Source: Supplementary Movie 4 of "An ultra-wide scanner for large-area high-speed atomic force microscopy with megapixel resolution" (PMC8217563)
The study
The authors build a wide-range scanner and control software for high-speed atomic force microscopy (HS-AFM), and test them on a calibration grating, collagen, annexin A5 (AnxA5) and living fibroblasts.

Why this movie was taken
It tests time-lapse imaging of a molecular process over a wide area. This is a cell-free sample: AnxA5 (from human placenta), a soluble protein that binds negatively charged phospholipids when calcium is present, on DOPC:DOPS (4:1) lipid on mica, in buffer with 2 mM CaCl2. Lipid incubation was cut from 20 to 2 min, to leave isolated bilayer islands and partially flattened vesicles. There is no fluorescent marker: colour shows height, brighter being higher. Left: overview, about 2.7 x 2.7 µm (2000 x 2000 pixels), full height range 20 nm. Right: 3.7x enlargement of the white box, range 8 nm, so the same object can look different in the two panels. One frame every 2 min, scanned line by line (17 Hz); printed clock 0 to 40 min. When AnxA5 was added relative to 0 min is not stated.

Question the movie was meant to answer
What happens to the membrane patches, their surfaces and the surrounding vesicles over time in the presence of AnxA5 and calcium?

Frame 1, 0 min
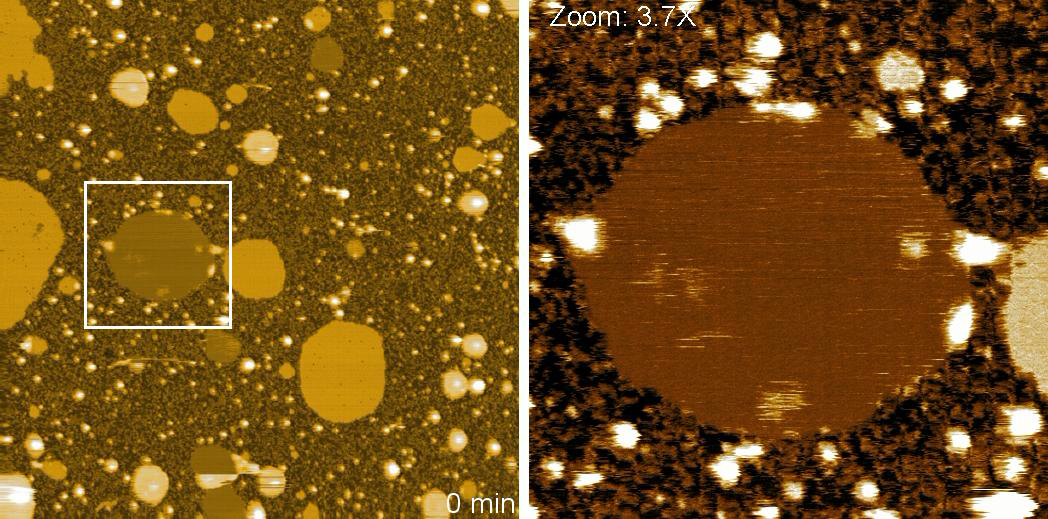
This cell-free system reduces an annexin–membrane interaction to its essentials: DOPC with about one fifth negatively charged DOPS, calcium, and AnxA5. Calcium ions bridge the protein's convex face to phosphatidylserine headgroups. In other work, bound AnxA5 assembles into trimers and then two-dimensional crystals, which stiffen membranes and are thought to help cells seal plasma membrane wounds (PMC6957514). The movie asks how isolated bilayer islands, their surfaces and neighbouring vesicles change as protein and lipid meet.

At clock 0 the lipid is caught at several stages of spreading on mica. Tall round particles are probably intact or partly flattened vesicles, while flat islands with sharp, rounded edges have already spread. The islands come in two heights. The enlarged one is low, consistent with a single bilayer; its neighbour and most large islands stand clearly higher. The largest tall islands already carry small dark pits, as expected of an AnxA5 crystal with vacant sites rather than two stacked bilayers. AnxA5 is therefore probably present and crystalline on most membrane before the clock starts, with the low islands lagging. Near the lowest islands, a tall lipid flap ends abruptly along one scan line, so the tip may be opening it.

The low island is mostly smooth, with no visible lattice, but a few fuzzy, streaked spots lie on it. Streaks broken between successive scan lines suggest loosely held or moving material, possibly small protein clusters, although tip instability can also produce them. Mobile AnxA5 could already cover the island without being resolved. The grainy ground between islands is probably mica carrying adsorbed protein or lipid.

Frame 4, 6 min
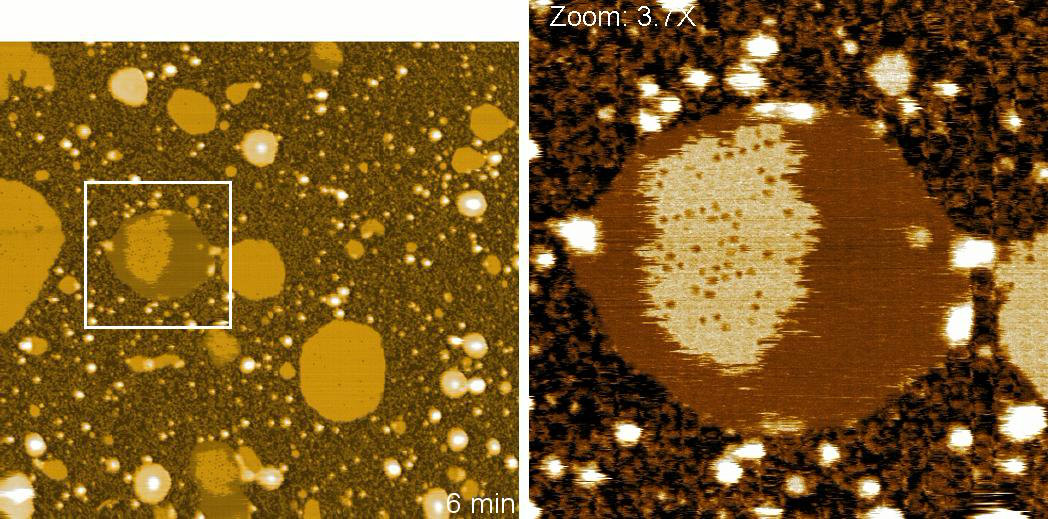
AnxA5 is very probably crystallizing on the low island. Between 0 and 2 min a raised patch forms next to streaks seen at clock 0, overlapping them only partly, and covers about 14% of the surface; by 6 min it covers nearly a third. Growth is uneven: upward to near the island's rim and toward the tall neighbour by 4 min, then about 100 nm downward by 6, while one side retreats slightly. At 4 min streaks lay ahead of the lower front, which later filled in, suggesting that mobile protein is captured there and can also detach.

Inside the patch, most dark pits keep their mutual positions, so this is a solid sheet rather than a fluid cluster. Neighbouring pits sit roughly 18 nm apart, with the next preferred spacings near 33 and 36 nm, as on a hexagonal lattice of the known p6 AnxA5 spacing, 17.7 nm (PMC6957514). They are probably sites lacking the central trimer, which can be absent without breaking the p6 lattice (PMC9778525).

Other low islands gain similar patches, while the tall ones hardly change. The patch matches the tall neighbour in height, supporting an existing AnxA5 coat there, and the low island's outline holds. Vesicle opening has also begun: the tall flap between the two lowest islands is gone by 4 min, leaving one continuous low bilayer, and the vesicle beside it starts to empty into a growing flat patch.

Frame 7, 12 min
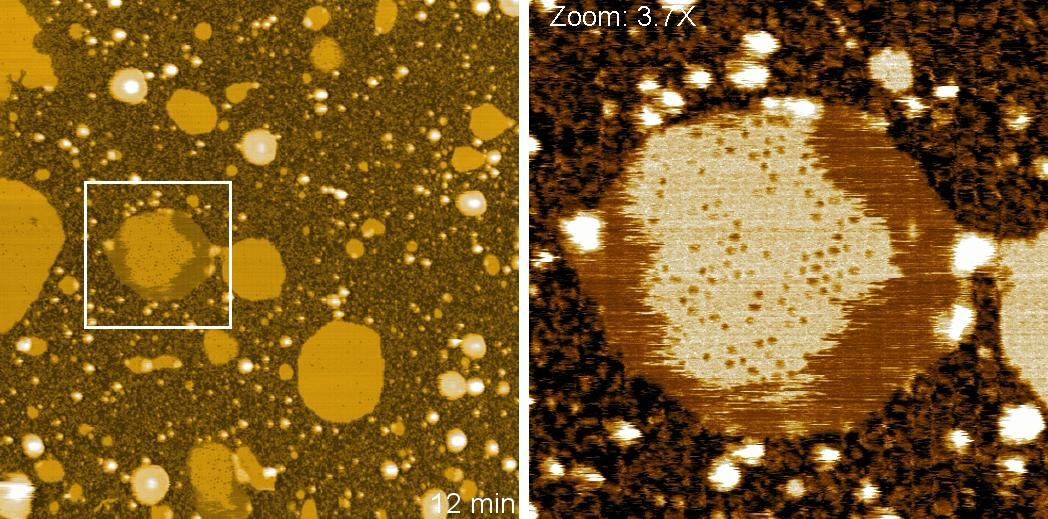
The AnxA5 sheet keeps growing by gaining protein at its edges, and now covers just over half of the low island. Growth is neither steady nor symmetrical. The sheet extends sideways and toward the lower left by 8 min, loses part of that lower-left corner by 10 min while advancing elsewhere, then pushes out a blunt point toward the neighbouring tall island by 12 min. This pattern suggests reversible attachment at the edge, with net gain. Streaks thicken over the remaining bare membrane, from about 3% to 12% of it, perhaps a larger mobile AnxA5 pool or more frequent edge exchange, although a harder-pressing tip would also do this.

Several interior pits hold their positions across frames, while newly grown regions carry fresh ones, so the sheet appears to form with defects. Some older pits fade, hinting that missing trimers can be filled.

Other partly coated islands also fill in. Beside the lowest one, a tall vesicle shrinks step by step from 8 to 12 min as the flat, crystal-height patch beside it enlarges, leaving only a small bright remnant. It therefore drains into a coated patch over several scans rather than collapsing at once. The enlarged island's outline is essentially unchanged.

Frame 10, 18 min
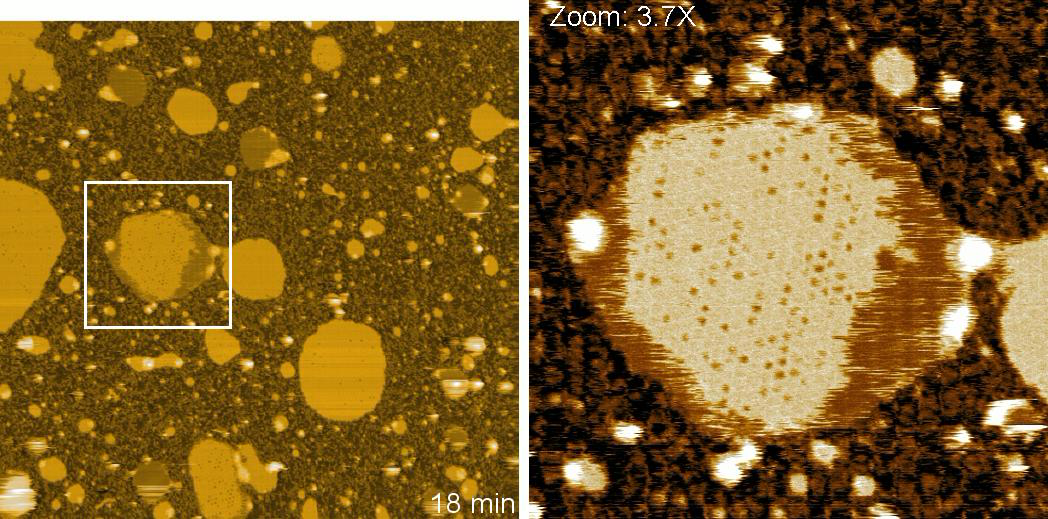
Vesicles now rupture in turn while the AnxA5 sheet keeps crystallizing. The tall vesicle nearest the upper left is disrupted by 14 min and a low disc by 16; two others break up by 16 min and are low discs at 18, when those at the lower left and lower right are half opened. Smaller tall particles also fall sharply in number from 12 to 18 min, to a little over half. Each disc keeps roughly the vesicle's footprint, and some have taller flat scraps alongside. Probably the upper membrane tears away, exposing a lower bilayer not yet carrying a crystal, while the scraps are already coated outer membrane. Several vesicles are caught low on one side and tall on the other, divided along a scan line, which points to the tip breaking them as it passes; adhesion to mica or stiffening by AnxA5 may have primed them. Low islands may arise this way.

On the enlarged island, protein fills most of the upper flank by 14 min, while the lower front slips back. That front then reaches close to the rim by 16 min and broadens by 18, leaving roughly a third uncrystallized, mostly facing the tall neighbour. Many older pits remain fixed, though some fade, as the new lattice gains its own.

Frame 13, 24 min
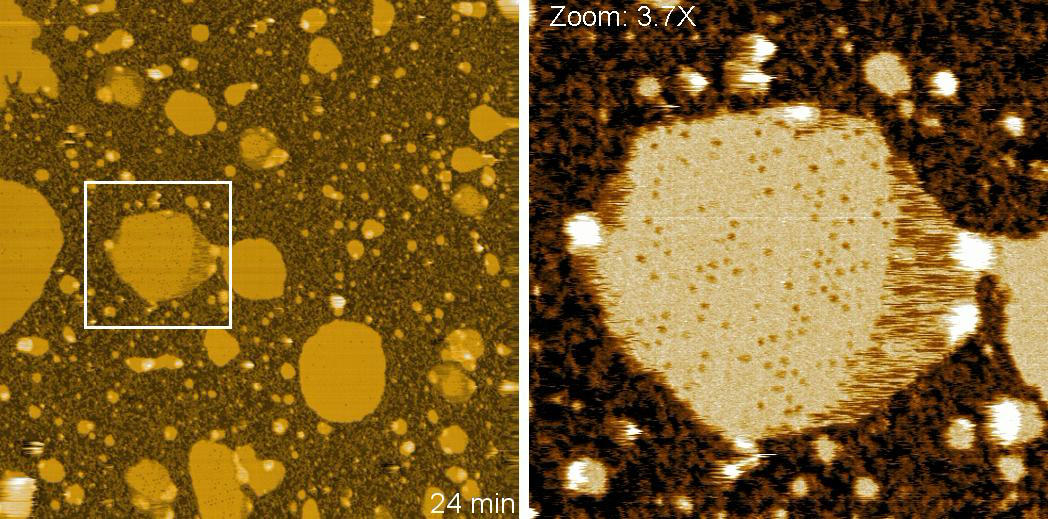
The AnxA5 sheet now covers about four fifths of the low island, and membrane newly exposed by vesicle rupture is gaining its own coat. On the enlarged island, the sheet first advances toward the tall neighbour while losing a little of its upper flank by 20 min. It refills that flank and most of the opposite margin by 22 min, then straightens its front by 24. The last bare wedge is crowded with crystal-height streaks, suggesting dense, mobile AnxA5 exchanging rapidly with the edge, although the tip may help dislodge it. Many interior pits persist, so the older lattice stays solid. The coated margin has also become more angular, with a corner at the upper left and a lower tip drawn toward a small particle by 24 min.

The low discs support the earlier rupture interpretation. The lower-left one gains raised patches by 20 min, the upper-left by 22, and both are largely coated by 24. Probably rupture exposes a previously sheltered leaflet, where AnxA5 binds and crystallizes within minutes. Rupture continues near the right edge. The vesicle half opened at 18 min is a low disc at 20, also partly coated by 24. Its tall neighbour shrinks at 20, breaks into streaks at 22 and by 24 is a set of overlapping flat pieces already at crystal height or above.

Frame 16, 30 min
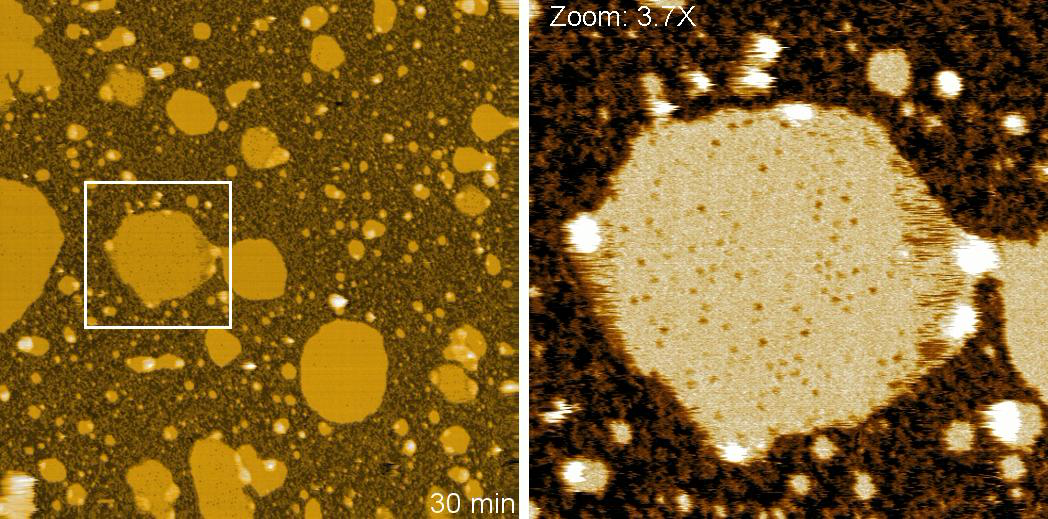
The AnxA5 crystal nearly seals the low island, reaching about nine tenths of its surface, but its last edge stays dynamic. At 26 min the front facing the tall neighbour is ragged, with open gaps behind a thick band of streaks. By 28 min crystal-height material fills much of that wedge, and by 30 the lower margin is mostly solid, leaving a narrow streaked fringe and a small bare pocket beside the two tall particles. Closure probably slows here because subunits at a curved rim have fewer lattice neighbours and detach easily. Many older pits persist, but the oldest lattice now carries fewer than half as many pits per area as it did at 6 min, while the newest strip has at least as many as that older part. The lattice therefore seems to form with vacancies that are filled as it ages, perhaps by central trimers arriving later.

The lower tip, already reaching toward a small particle at 24 min, extends into a short point by 26 with a particle sitting on it. Lipid from that particle has probably merged with the island and been coated.

Elsewhere, the exposed discs approach full coverage. The overlapping pieces left near the right edge change only slightly, and no large vesicle visibly collapses in this interval.

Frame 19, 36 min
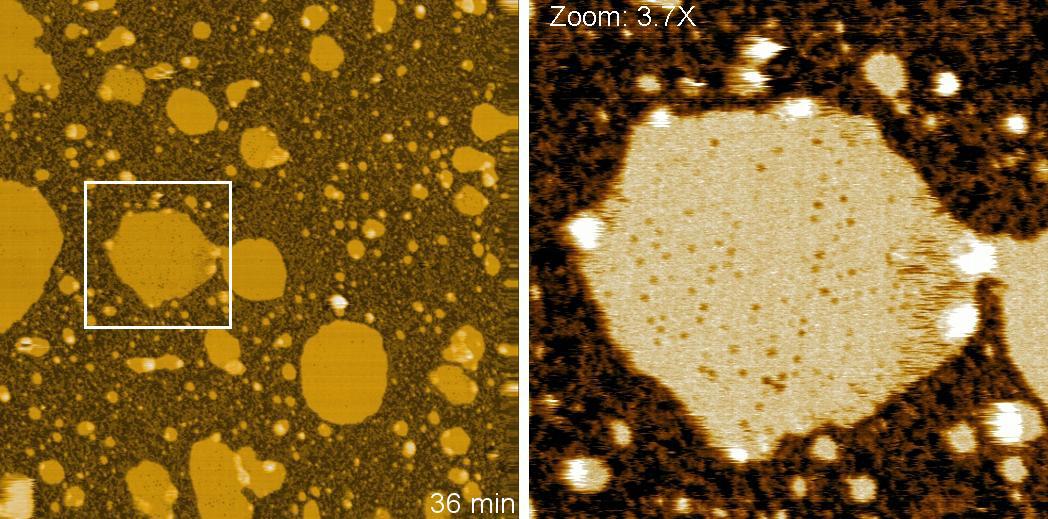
Crystallization on the enlarged island is now close to a standstill, at about 95% coverage: AnxA5 still fills some edges, but does not close the last one. The fringe along the margin opposite the tall neighbour narrows and is largely solid by 36 min. In the wedge beside the two tall particles, the gaps change place more than they shrink: they lie close to the particles at 32 min, streaks spread along the upper flank at 34, and that flank is solid again at 36 while streaks remain beside the particles. Attachment and detachment there are probably near balance, although the tip passing over those particles could also keep the edge loose. Some interior pits stay in place, but many of those seen at 30 min are no longer found at 36, consistent with continued filling of vacancies, though shallow pits are easily missed.

The island's rim also changes. A tall particle lying just outside its upper-left corner at 30 min sits on the rim by 32, and the already angular corner moves out slightly to meet it. As at the lower tip, some lipid probably joined and was coated within one frame interval. The coated patch above the island likewise gains a small tail.

Elsewhere, the discs left by ruptured vesicles look smoother, consistent with their coats completing.

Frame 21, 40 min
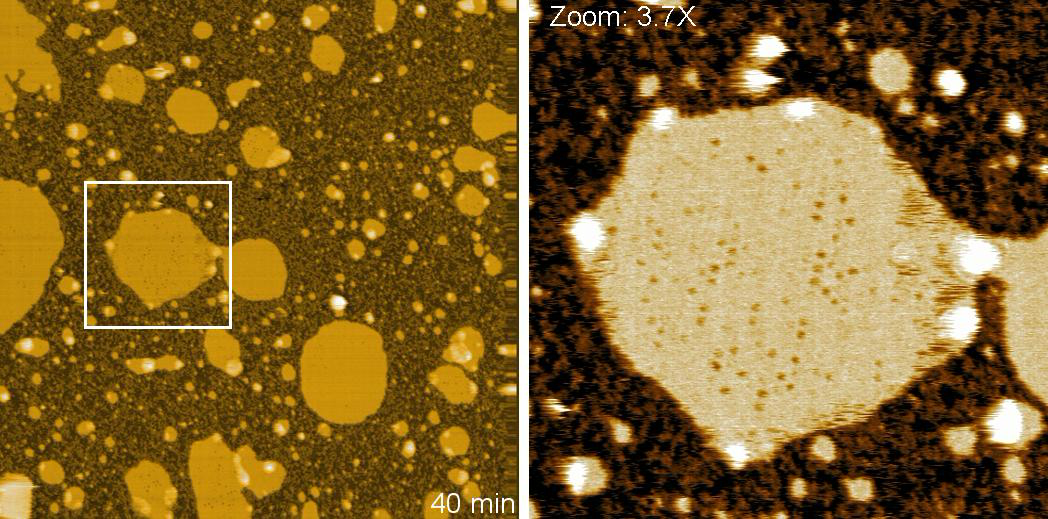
The AnxA5 crystal now nearly covers the enlarged island, but its edge is still exchanging protein. The wedge beside the two tall particles stays ragged at 38 min, then largely fills by 40, leaving short streaked gaps close to the particles. Meanwhile the upper flank facing the neighbour, solid at 36, frays at 38 and is still loose in one patch at 40. The near-standstill was therefore not final: the sheet gains in one place and loosens in another, probably because weakly held subunits at the rim detach and rebind, perhaps helped by the tip.

Interior pits are still visible, but the oldest lattice now holds only about a third as many per area as at 6 min, so most early vacancies have probably been filled. The coated patch above loses its tail and rounds up beside a small separate particle, so the tail was probably not a lasting lipid addition.

No clear new vesicle rupture appears, and one tall object at the lower-left corner of the overview has survived throughout. Over 40 min, the enlarged island keeps its place and nearly its area while becoming more angular, AnxA5 crystallizes across the low patches, and many vesicles rupture or flatten into pieces that become coated.

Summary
Calcium lets AnxA5 bind phosphatidylserine headgroups, and bound protein can then assemble laterally into a crystal that coats the membrane. At 0 min, the enlarged island is low and mostly smooth, with streaks that suggest loosely held protein, while the largest tall islands already carry pits like those of the later sheet, so they were probably coated before the clock starts. By 2 min, a raised sheet appears next to some of the streaks. It covers nearly a third of the island at 6 min, just over half at 12, two thirds at 18, about four fifths at 24 and about 95% at 40. Pits that hold their positions show that the sheet is solid, while edges that advance and retreat indicate reversible attachment with net gain. Growth slows after about 28 min, and a streaked margin remains at 40.

Around the islands, vesicles open or drain from the first minutes, with a burst of ruptures from 14 to 24 min that leaves low discs or flat pieces. Discs gain raised patches and are largely coated within minutes. By 40 min, most exposed membrane carries a crystal-height layer.

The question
The movie answers this partly. It clearly shows that low patches persist and gain a crystal-height layer (0, 12, 24 and 40 min). The enlarged island's area changes by less than a tenth, and its outline changes modestly, with local additions where particles touch the rim (24–32 min). It also shows vesicles flattening into discs that then become coated (14–24 min). That the layer is crystalline AnxA5 is an inference from its step height, fixed pits and hexagonal pit spacing of roughly 18 nm, matching the known 17.7 nm p6 lattice (PMC6957514). In the paper's own movie of the same lipids in a buffer listed without calcium or AnxA5 (Supplementary Movie 2), patches show no pits and two merge within seconds; it is not a matched control, being much shorter and faster. Several vesicles are caught half open, divided along a scan line, so the tip probably triggered many ruptures. Whether AnxA5 or mica adhesion primed them is unresolved, because there is no matched comparison and the time of AnxA5 addition is unknown.

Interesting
First, the last margin to close lies beside two tall particles and stays streaked from 24 to 40 min. Weakly held subunits at a curved rim, or tip disturbance near the particles, could keep it open. I am fairly sure of the persistence, but not of the cause. Varying tip force, scan direction and AnxA5 concentration would separate these.

Second, the lattice seems to mend with age. In its oldest part, pits fall from about 1000 per square micrometre at 6 min to about 325 at 40, while in the same frames recently grown lattice carries more pits than old (28 and 30 min). Missing central trimers may be filled later. Confidence is moderate, since shallow pits can be missed; molecular-resolution imaging at several protein concentrations could test it.

Third, the rounded island becomes more angular, with straighter edges and corners at attached particles (0 versus 24–40 min). The stiff crystal may straighten the membrane edge, or particles may pin it and donate lipid. The shape change is visible, but the mechanism is a guess. Labelled vesicle lipid and a crystallization-deficient AnxA5 mutant would help distinguish them.

